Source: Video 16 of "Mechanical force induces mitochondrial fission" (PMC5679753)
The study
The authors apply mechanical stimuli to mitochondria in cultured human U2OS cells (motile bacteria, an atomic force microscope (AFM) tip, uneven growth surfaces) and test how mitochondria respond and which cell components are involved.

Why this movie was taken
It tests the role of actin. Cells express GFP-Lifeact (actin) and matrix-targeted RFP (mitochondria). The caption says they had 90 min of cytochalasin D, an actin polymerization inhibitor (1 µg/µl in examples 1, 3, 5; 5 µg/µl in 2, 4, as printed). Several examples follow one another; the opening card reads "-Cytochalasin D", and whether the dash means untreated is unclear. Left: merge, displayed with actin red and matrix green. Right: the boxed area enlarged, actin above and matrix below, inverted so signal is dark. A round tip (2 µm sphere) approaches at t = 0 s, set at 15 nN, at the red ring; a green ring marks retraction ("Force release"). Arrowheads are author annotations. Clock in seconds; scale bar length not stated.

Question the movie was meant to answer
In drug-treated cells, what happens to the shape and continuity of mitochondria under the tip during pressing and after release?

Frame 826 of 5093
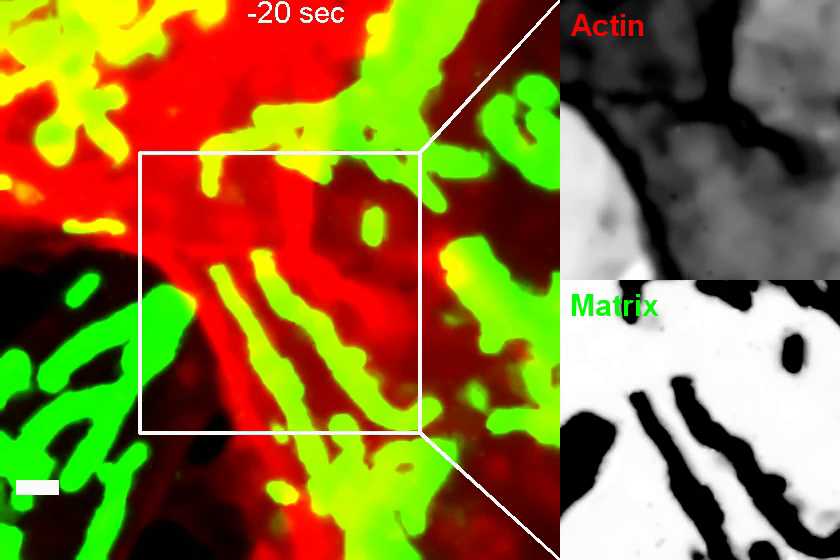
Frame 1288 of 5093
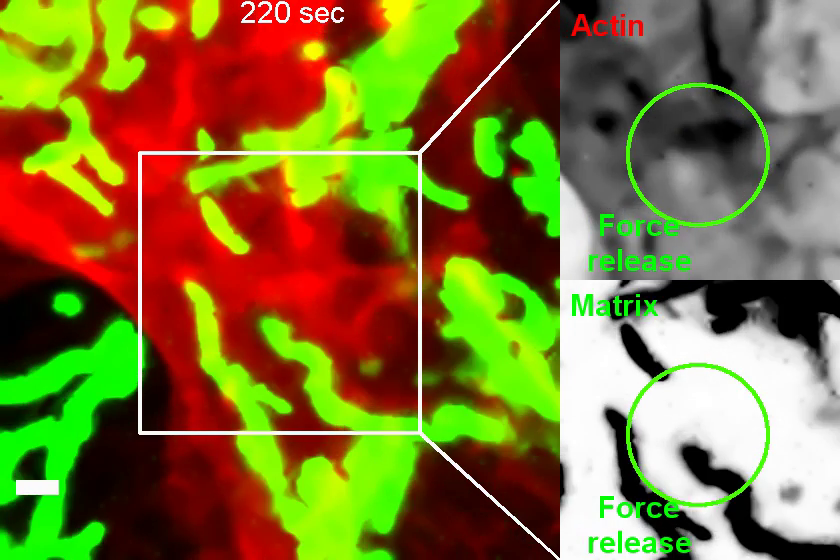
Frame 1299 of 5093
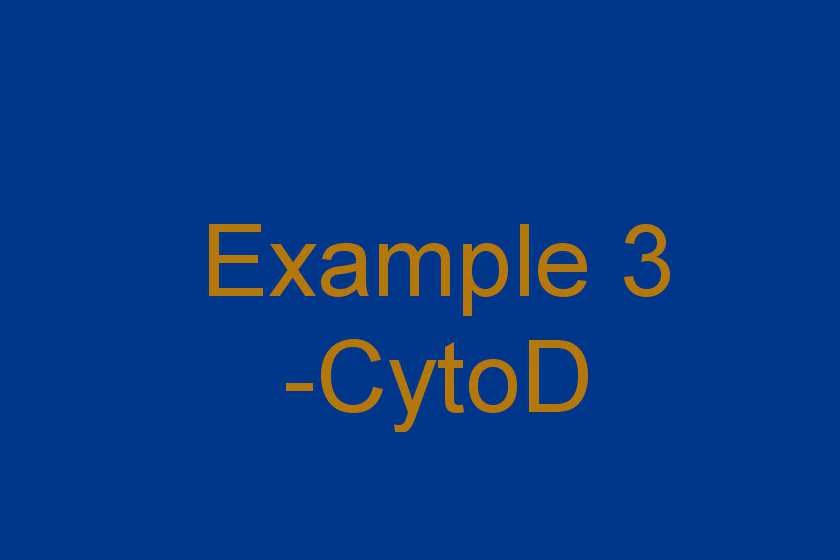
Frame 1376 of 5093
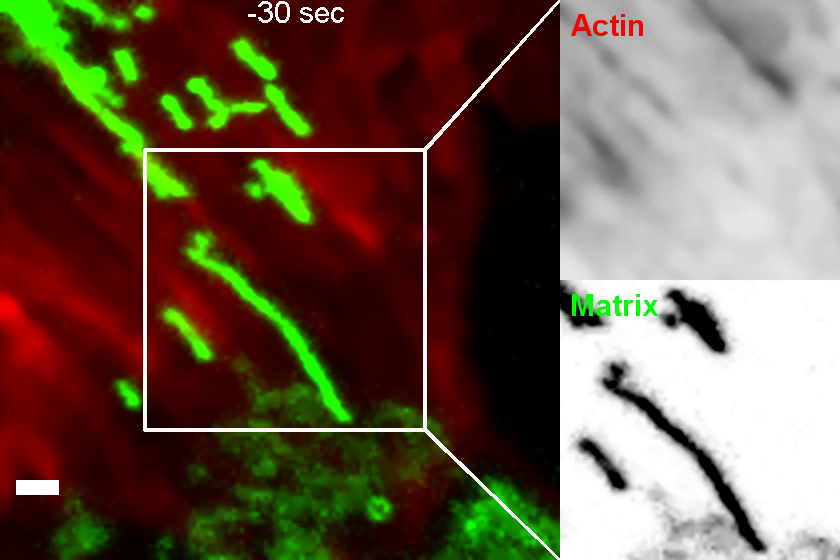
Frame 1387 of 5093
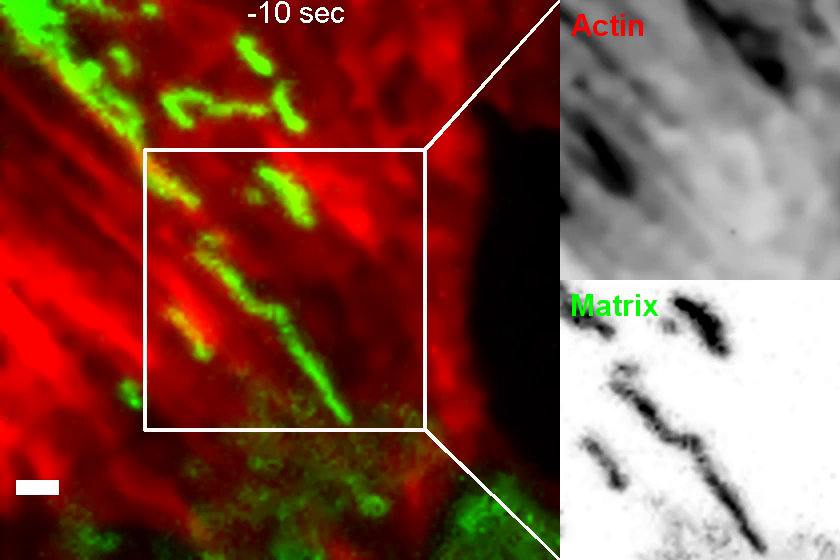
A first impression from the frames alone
Two-phase response under sustained force: thin, refill, then divide. In untreated example 2 the matrix thins to a thread at contact and a broad neck returns by 50 s. The neck then pinches at 60 s and is lost by 70 s, all while the tip is down. Treated example 4 also regains a bridge at 20 s before parting at 40 s. Simple crushing or tearing should not relax first. Inference: an initial passive deformation partly recovers and a separate active step, probably Drp1 constriction, follows. The treated case suggests that normal actin assembly is not essential for that second step.

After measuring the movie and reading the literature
Pressed mitochondria partly refill, then divide
When a small sphere presses on a cell, the mitochondrion under it loses its filling signal at once and, in three of eight filmed examples, partly regains it while the sphere is still down before it splits.

Limits first: Video 16 has no DRP1 signal, outer-membrane marker, force trace or z-stack, so what drives either phase is untested in it.

The first reader's sequence is in the pixels. In untreated example 2 the matrix signal under the tip is almost lost at contact (16 of 255), climbs to 84, 95 and 231 at 20, 30 and 50 s, then falls to 58 and 6 at 60 and 70 s. The returning neck is only about 40% of normal width, and its peak rests on one time point. Frames are distinct, drift is negligible, and the actin-poor spot under the tip keeps clearing as the neck refills. Treated examples 4 and 1 behave similarly. That makes three of eight examples. Control Video 11 shows none in three. Video 6 shows no clear case; in two of three measured examples a one-frame rise precedes division but is no larger than noise.

Does early thinning reverse under load without DRP1? Often, not always. In Video 7 outer-membrane signal at the weakest point falls and returns with the tip down in three of four examples: 0.78 to 0.24 to 0.85 (example 4), 0.62 to 0.19 to 0.79 (example 3), 0.60 to 0.21 to mostly 0.45-0.79 (example 1). Example 2 stays thin (0.43 at 290 s). In Video 8 example 2 reconnects, example 3 regains only a late thread, and example 1 stays thin. So four of seven recover clearly, and deformation can relax without normal DRP1 while the tip stays down. The paper's counts show that division mostly needs DRP1 (36/41 against 10/41). Together these fit a passive deformation followed by a separate cut, but linking DRP1 to the second pinch here is inference.

Refilling may be ordinary mechanics. The neck shifts from 18 to 24 px from the tip axis and Video 7 tubes bend round the tip, so slipping outward is a simple reading. Falling force is not excluded. Focus contributes something: sharpness dips at 0-30 s and a nearby mitochondrion fades at 50-60 s.

The paper already proposes constriction, delayed recruitment and division, and judges actin polymerization unnecessary. Its text places DRP1-deficient recovery after retraction, yet Figure 2-figure supplement 1 shows one tube continuous before release and Figure 4F shows a refill before a split. What remains new is the measured time course and count. Limited searches found no direct precedent; reversible constriction is known.

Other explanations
1. Focus or vertical displacement, the tube leaving and re-entering the section. For: sharpness falls 10-15% at 0-30 s and a mitochondrion fades at 50-60 s; Video 8 examples 1 and 3 blur. Against: the largest change is at the pressed stretch, adjoining tube stays saturated, the final gap persists after release. About 25% as main cause of apparent refill. 
2. Contact force falls (drift, or viscoelastic relaxation at fixed height). For: no feedback mode or force trace in Methods. Against: actin-poor spot clears through refill; tip glow persists in Video 7. Not excluded; about 25% as a contributor, overlapping with the preferred account. 
3. Sideways escape. Neck moves from 18 to 24 px from the tip axis, and Video 7 tubes bend round the tip. This may be the whole cause of refilling; it is part of the preferred account and makes it ordinary mechanics. 
4. Break, re-fusion, second break. For: matrix at 0 s is near background (16/255). Against: outer membrane is reduced but present at contact in Video 7, in other cells. About 5%. 
5. Mechanical tearing in stages, no active step. For: 10 of 41 DRP1-depleted approaches still divide. About 15% for any single event.

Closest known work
NEAREST, opened: PMC5679753, the source paper. Same movies, constriction then DRP1-dependent division, reversibility without DRP1; its figures already display one refill-then-split event and DRP1-depleted recovery under load. Left as new: the measured time course, the count (3 of 8), and the remark that refilling can precede division while the tip is down. 
PMC13627768 (pearling review, opened in passages): reversible constriction with a continuous contour, also mechanically induced, distinct from fission. Differs: periodic beads, not one neck under a held probe. 
PMC13364638 (DRP1/MID49, abstract only): DRP1 stalls at preconstricted sites; no applied force. 
PMC6286342 (abstract only): Drp1 constricts and severs; no applied force. 
Six searches showed no title or abstract with thin-refill-divide under a held probe; a limited search of open papers.

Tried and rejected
Repeated-frame artefact rejected: refill frames are distinct. Frame drift rejected: at most 0.3 px after contact. Arrowhead bias: left panel used for untreated example 2; Video 7 inset measure replaced by the merge. Path tracing took wrong routes at 90 s in example 2 and 30-60 s in treated example 4; discarded. Video 6 outer membrane, measured in three examples, gave no clear repeat: example 2 0.27-0.45 then 0.54 one frame before 0.16; example 3 0.17-0.32 then 0.53 before 0.13; example 6 0.59, 0.62, then 0.12. Single-frame swings of this size also occur in Video 7 example 2, so these are not counted. Video 6 matrix is too noisy. Video 11 stays thinned until division. Distances kept in pixels because scale-bar length is unstated.

